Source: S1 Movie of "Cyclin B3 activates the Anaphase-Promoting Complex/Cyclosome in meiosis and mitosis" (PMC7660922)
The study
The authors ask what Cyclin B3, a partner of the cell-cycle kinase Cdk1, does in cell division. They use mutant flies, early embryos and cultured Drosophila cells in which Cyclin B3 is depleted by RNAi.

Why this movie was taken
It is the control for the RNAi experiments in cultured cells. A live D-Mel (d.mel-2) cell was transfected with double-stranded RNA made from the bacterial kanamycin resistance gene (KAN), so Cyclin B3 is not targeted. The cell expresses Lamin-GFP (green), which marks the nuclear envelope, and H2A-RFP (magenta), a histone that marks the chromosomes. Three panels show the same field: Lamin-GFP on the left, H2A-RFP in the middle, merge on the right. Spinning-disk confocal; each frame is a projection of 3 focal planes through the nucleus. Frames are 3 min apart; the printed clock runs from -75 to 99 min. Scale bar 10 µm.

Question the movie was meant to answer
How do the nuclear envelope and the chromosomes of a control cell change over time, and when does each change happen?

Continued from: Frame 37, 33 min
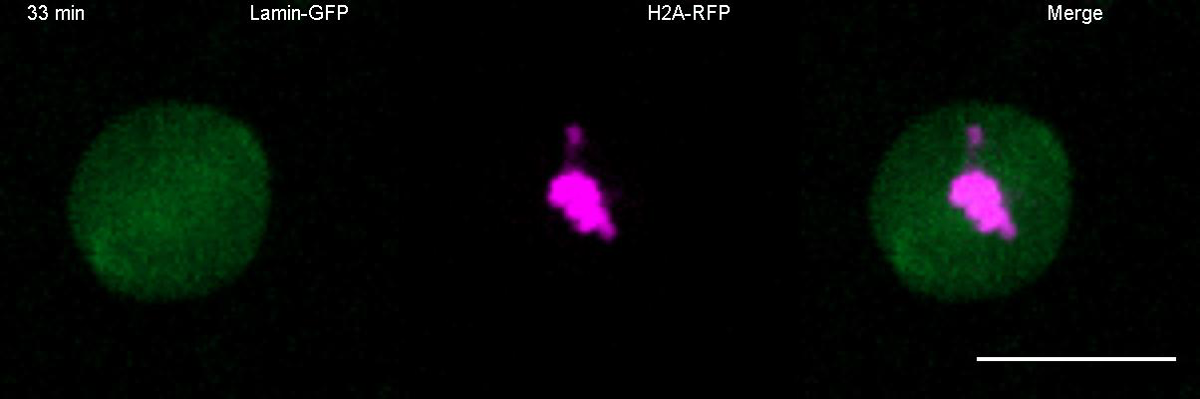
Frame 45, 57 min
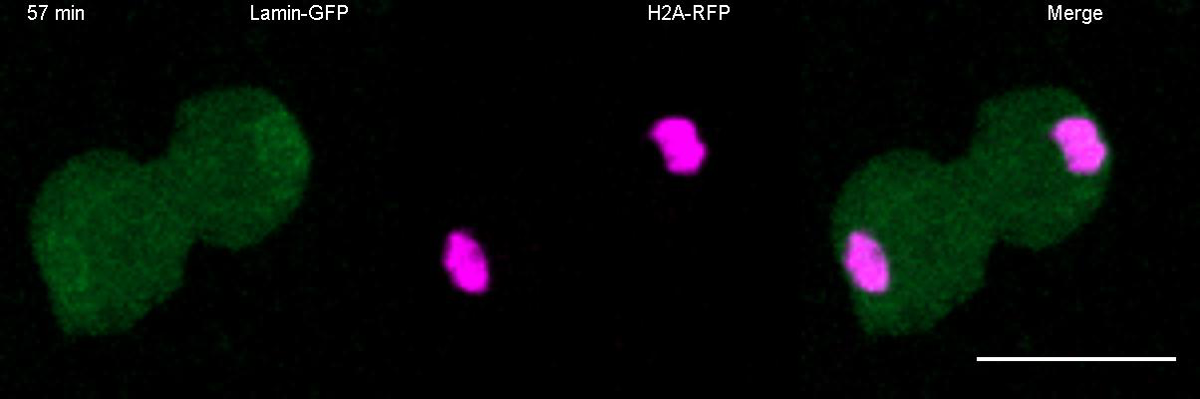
The cell has segregated its chromosomes and is now in telophase, dividing in two. Until 45 min, H2A-RFP chromosomes kept projecting from the band, so the alignment at 33 min was not yet settled; only at 48 min are they compact again. Anaphase begins between 48 and 51 min: at 51 two ragged sets lie about 4 µm apart in a cell that is still round, roughly 50 min after the first lamin leakage. By 54 min they are 10 µm apart, separating at about 2 µm per minute while the cell elongates. The checkpoint was probably satisfied, letting APC/C trigger securin and cyclin destruction.

The sets separated along the line joining the two lamin patches, supporting their position near the spindle poles. The faint strand persisted weakly beside the plate, and a similar wisp trailing one set at 54 min is gone by 57, favouring a long arm or late-joining chromosome that was not visibly left behind.

By 57 min the sets are 12 µm apart and a furrow, probably actomyosin-driven, has roughly halved the cell's width. Faint Lamin-GFP outlines around both chromatin masses suggest that falling Cdk1 activity is starting lamina reassembly, though most lamin remains dispersed.

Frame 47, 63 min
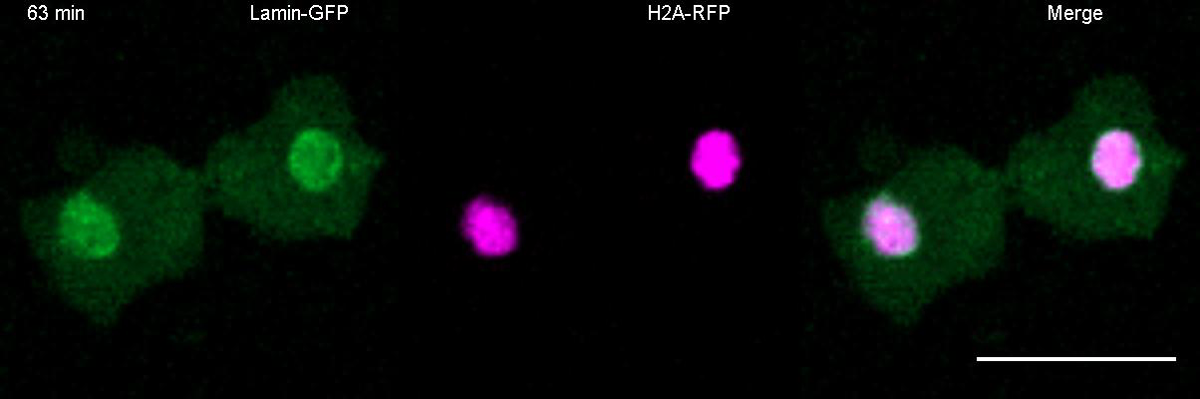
The two daughter cells are rebuilding their nuclei while cytokinesis nears its end. Lamin-GFP forms a distinct rim around both chromatin masses by 60 min, only about 9-12 min after anaphase began, and by 63 min the nuclei are brighter still while the cytoplasm has dimmed. Dispersed lamin is therefore being recruited, probably because falling Cdk1 activity lets phosphatases dephosphorylate it. Lamin also fills the nuclear interior, which suggests import through newly formed pores, although lamina seen face-on would add to this.

H2A-RFP masses have become rounder but remain compact, only about 2.5 by 3 µm. One now looks dimmer and more textured, so chromatin may be starting to loosen, or that nucleus may lie slightly out of focus.

The furrow has narrowed to a thin neck, probably around the midbody; abscission cannot be judged. Both daughters have put out pointed edges and lobes that change between 60 and 63 min. These could be blebs of a cortex still contracting, or the start of respreading as mitotic tension relaxes. Their nuclei peaked near 13 µm apart, then moved slightly back inward, away from the far cell edges.

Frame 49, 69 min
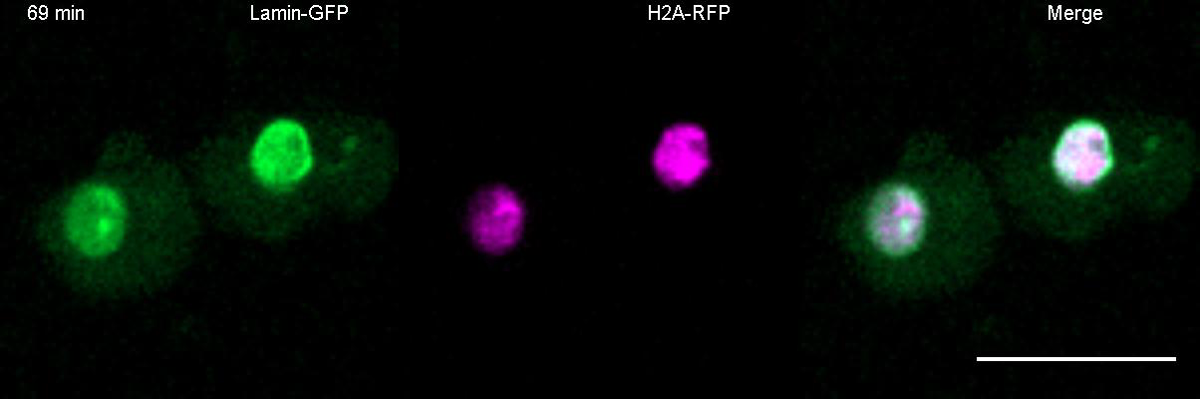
Both daughters are rebuilding their nuclei, which are beginning to expand while the chromatin inside decondenses. Lamin-GFP brightens in the nuclei as the cytoplasm dims further, so dispersed lamin is still being recruited, probably through import as well as assembly on the envelope. The nuclei average about 2.8-2.9 µm across at 63 and 3.0-3.1 µm now. This small gain fits import-driven growth, but orientation and focus could account for part of it.

H2A-RFP becomes mottled in one daughter by 66 min, and by 69 the other has opened a chromatin-poor pocket against its lamin rim, perhaps a reforming nucleolus or an envelope fold. Decondensation is therefore likely in both, although focus probably adds to the first nucleus's dimness. That nucleus also holds a new bright lamin spot, perhaps a fold or aggregate.

The daughters' lobes have moved by 66 min and mostly retract by 69, with a small one left, so short-lived blebbing fits better than steady respreading. One nucleus moves about 2 µm toward its sister. A dark gap opens where the neck was by 66, so the cytoplasms look separated, but a thin bridge could remain and abscission is unproven.

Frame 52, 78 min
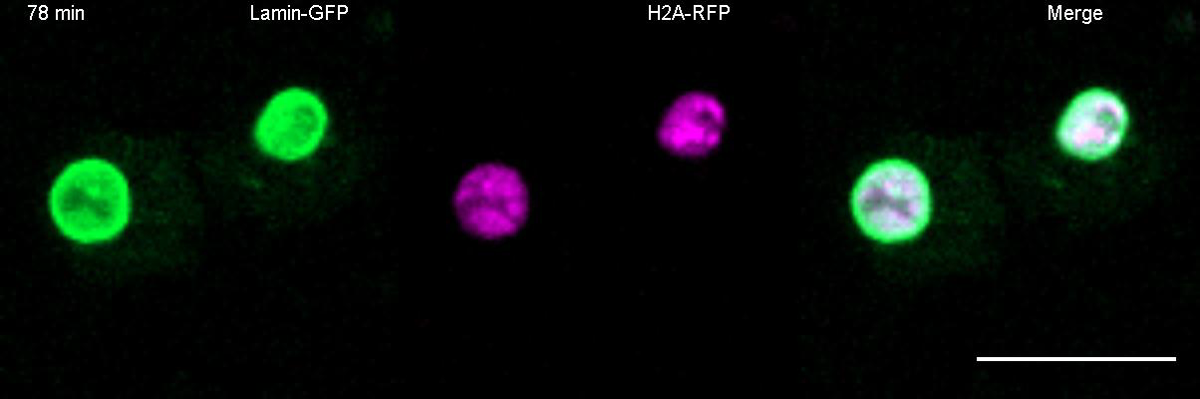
The daughter nuclei keep growing and clearing lamin from the cytoplasm, moving from telophase toward early G1. By 72 min Lamin-GFP forms a sharper, closed rim in both, and by 78 the nuclei are about 4.1 and 3.6 µm across, while the cytoplasm has fallen to about a third of its level in late anaphase. Import, with assembly on the expanding envelope, best explains this depletion; strong interior lamin suggests that not all of it has joined the rim.

H2A-RFP spreads with the growing nuclei and stays mottled, supporting decondensation. One nucleus regained brightness by 72 min, so its dimness at 69 was largely focus. The other's chromatin-poor pocket persists, favouring a reforming nucleolus, though lamin appears within it at 78 and a fold remains possible. A central patch poor in both markers in the first nucleus may also be nucleolar.

Small lamin foci in one daughter's cytoplasm are probably unincorporated remnants. The dark gap between the daughters persists, but without a membrane or midbody marker abscission remains unproven.

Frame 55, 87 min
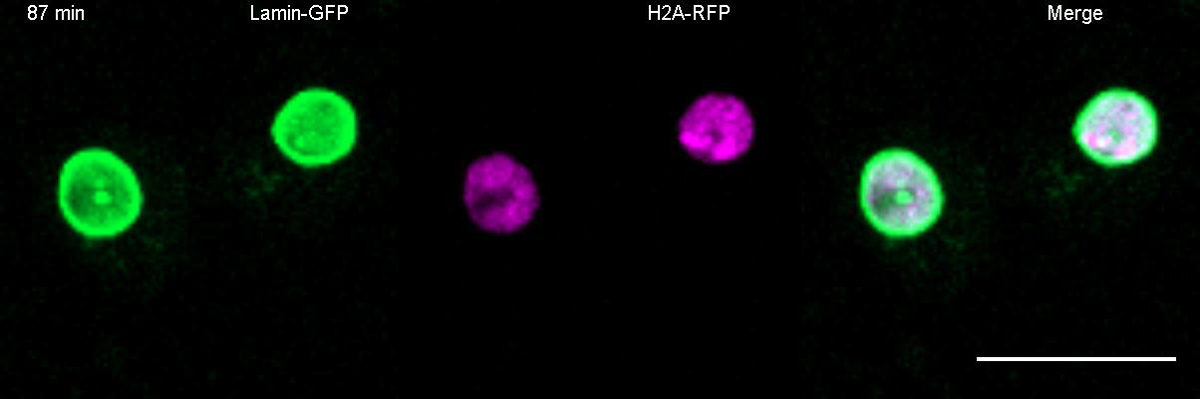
The daughters are settling into early G1: their nuclei are still enlarging, and the smaller one is catching up. It grows from about 3.6 to 4.0-4.3 µm, while its sister gains only slightly, to about 4.2 by 4.5 µm. Closed Lamin-GFP rims and a further fading of the cytoplasmic haze fit continued import and envelope expansion, now probably slowing as free lamin runs out. A few short lamin foci persist and shift around the smaller nucleus, probably remnants not yet incorporated.

H2A-RFP spreads more evenly as both nuclei grow. In the smaller one, a dense clump from 81 min onward stays near the rim, probably heterochromatin, while the chromatin-poor pocket shrinks and shifts; turning or a closing fold could explain this.

In the larger nucleus, a lamin spot appears by 84 min and sharpens by 87 beside the patch poor in both markers, which remains a plausible nucleolus. The spot excludes chromatin, so it may be an envelope infolding seen end-on, like those before mitosis, or an internal lamin aggregate.

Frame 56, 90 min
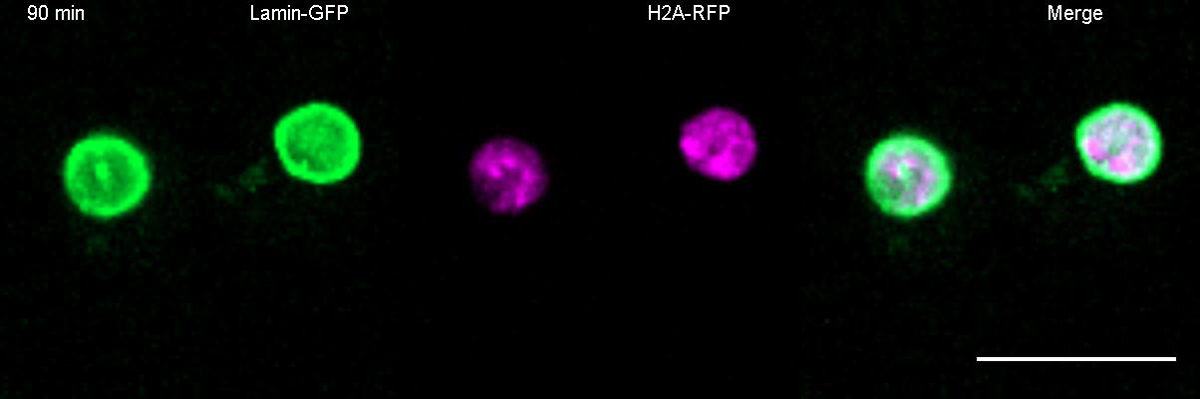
The daughters remain in early G1 with closed nuclei, and the main change is movement, as growth is now close to the measurement limit. The nuclei shift about 1 µm and 0.8 µm in opposite directions, mostly across the line joining them, and end slightly closer together, about 10.7 µm apart. Cytoskeletal forces or whole-cell movement could do this; no cell-surface marker separates them. The larger nucleus rounds from an oval to about 4.4 µm across with little change in area, while its sister reaches about 4.2-4.3 µm.

In the larger nucleus, the compact lamin spot becomes a dimmer streak flanked by bright H2A-RFP clumps, and the chromatin-poor area spreads toward one rim. A fold turning would explain this better than a solid aggregate, but the softer rim suggests some focus change.

The smaller nucleus keeps its dense clump near the rim and shows a rounded chromatin-poor patch, possibly nucleolar. Lamin foci persist in the cytoplasm on the side facing its sister, still not incorporated.

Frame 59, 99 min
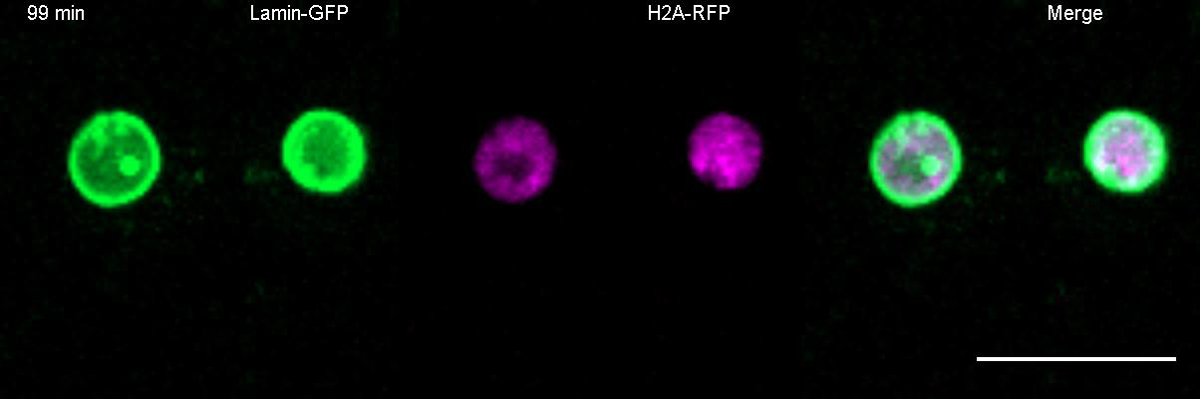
The daughters remain in early G1, and the larger nucleus is growing again. It reaches about 4.6 by 4.9 µm, larger or equal at each step, so the plateau suggested at 87-90 min was premature, though sharper focus may add a little. Its Lamin-GFP rim stands out more because the interior dims, while the rim itself does not brighten. Interior lamin may be joining an envelope that is also expanding, but sharper focus could give the same contrast. H2A-RFP spreads into a dimmer, more open network, as in decondensation.

The lamin spot is compact again at 93 min, blocky at 96 and round at 99, beside the patch poor in both markers. Smaller lamin patches appear near the rim at 93 and 99. A single flat fold turning now seems less likely than I said at 90; tubular infoldings or lamin aggregates fit better.

The smaller nucleus becomes oval at 93-96, with lamin over its centre, then round and clearer inside without clear net growth. Its dense H2A-RFP clump is no longer distinct at 99, so the nucleus probably turned.

Faint cytoplasmic lamin foci remain. About 50 minutes after anaphase, both nuclei are closed but still smaller than their mother's.

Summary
Lamin supports a closed nuclear envelope until mitotic Cdk1 activity disassembles it; once that activity falls, lamin reassembles around the segregated chromatin. From -75 to about -15 min, the nucleus stays closed, deeply folded and mobile, and it bends strongly at -18. H2A-RFP clumps are no more distinct than in earlier interphase views until thick masses form at -6; arms at -3 establish prophase. A trace of Lamin-GFP is outside the nucleus at -3 and a clear haze at 0, while most of the rim persists as a ragged shell. The rim fades at 9 and is nearly all dispersed by 18 min, with slightly more lamin along the spindle axis. Chromosomes gather into a band by 33, keep projecting arms until 45 and are compact at 48. Two sets are 4 µm apart at 51 and 10 µm apart at 54, and a furrow divides the cell by 57. APC/C-driven destruction of securin and cyclins probably triggers this, but neither is labelled. Lamin rims return by 60; the nuclei then grow and chromatin decondenses. The cytoplasm keeps about a third of its lamin at 78 and is nearly clear by 87. By 99, two early G1 nuclei remain closed and smaller than their mother's.

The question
The movie answers this clearly for the order of events and to within a frame or two for the main ones. Chromosomes form thick masses at -6 and arms at -3, as lamin starts to leak (trace at -3, clear at 0 to 3). The lamina is then lost mainly between 6 and 18 min. Anaphase begins between 48 and 51 min, about 50 minutes after first leakage. Faint lamin outlines show at 57 and rims by 60, 9-12 minutes after anaphase onset. They strengthen through 63-78 as chromatin loosens from about 66.

The start of prophase stays uncertain because folding and focus obscure early condensation, and metaphase is seen obliquely. This is one cell at three-minute sampling, and lamin alone does not report membrane or pores. Another control cell of the study, with Cyclin B and lamin labelled, went from a broken rim to a furrow in about 20 minutes, against about 45 here, so the duration of this one mitosis should not be taken as the norm. By itself the movie cannot show what Cyclin B3 does.

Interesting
The nucleus dents at two roughly opposite sites, shallowly at -9 min and deeply by 3, and chromosomes later separate along that line. Centrosomal microtubules may push or pull on the envelope before it opens. I am moderately sure of the link: S2-cell envelopes fold and open at the poles (PMC6003134), and in the study's Cyclin B control, spots that are probably centrosomes lie on the dented face of the nucleus. Tubulin and centrosome markers would test it, with microtubule depolymerisation or dynein RNAi.

Lamin leaks several minutes before the rim collapses, suggesting two steps: local opening or pore leakage, then bulk disassembly. The order is fairly certain, the mechanism is not. Imaging a nuclear-import reporter, a pore protein and a membrane marker together at faster intervals would separate them.

The mother's nucleus is deeply folded, but both daughters at 99 min are nearly round with few folds; one contains a compact lamin spot and smaller patches near its rim. Mitosis may reset the folding, which could return as nuclei grow, and the spots could be new infoldings or aggregates. Confidence is low, since Lamin-GFP may promote folds. Longer full-depth imaging, a membrane dye and endogenous lamin staining would test this.

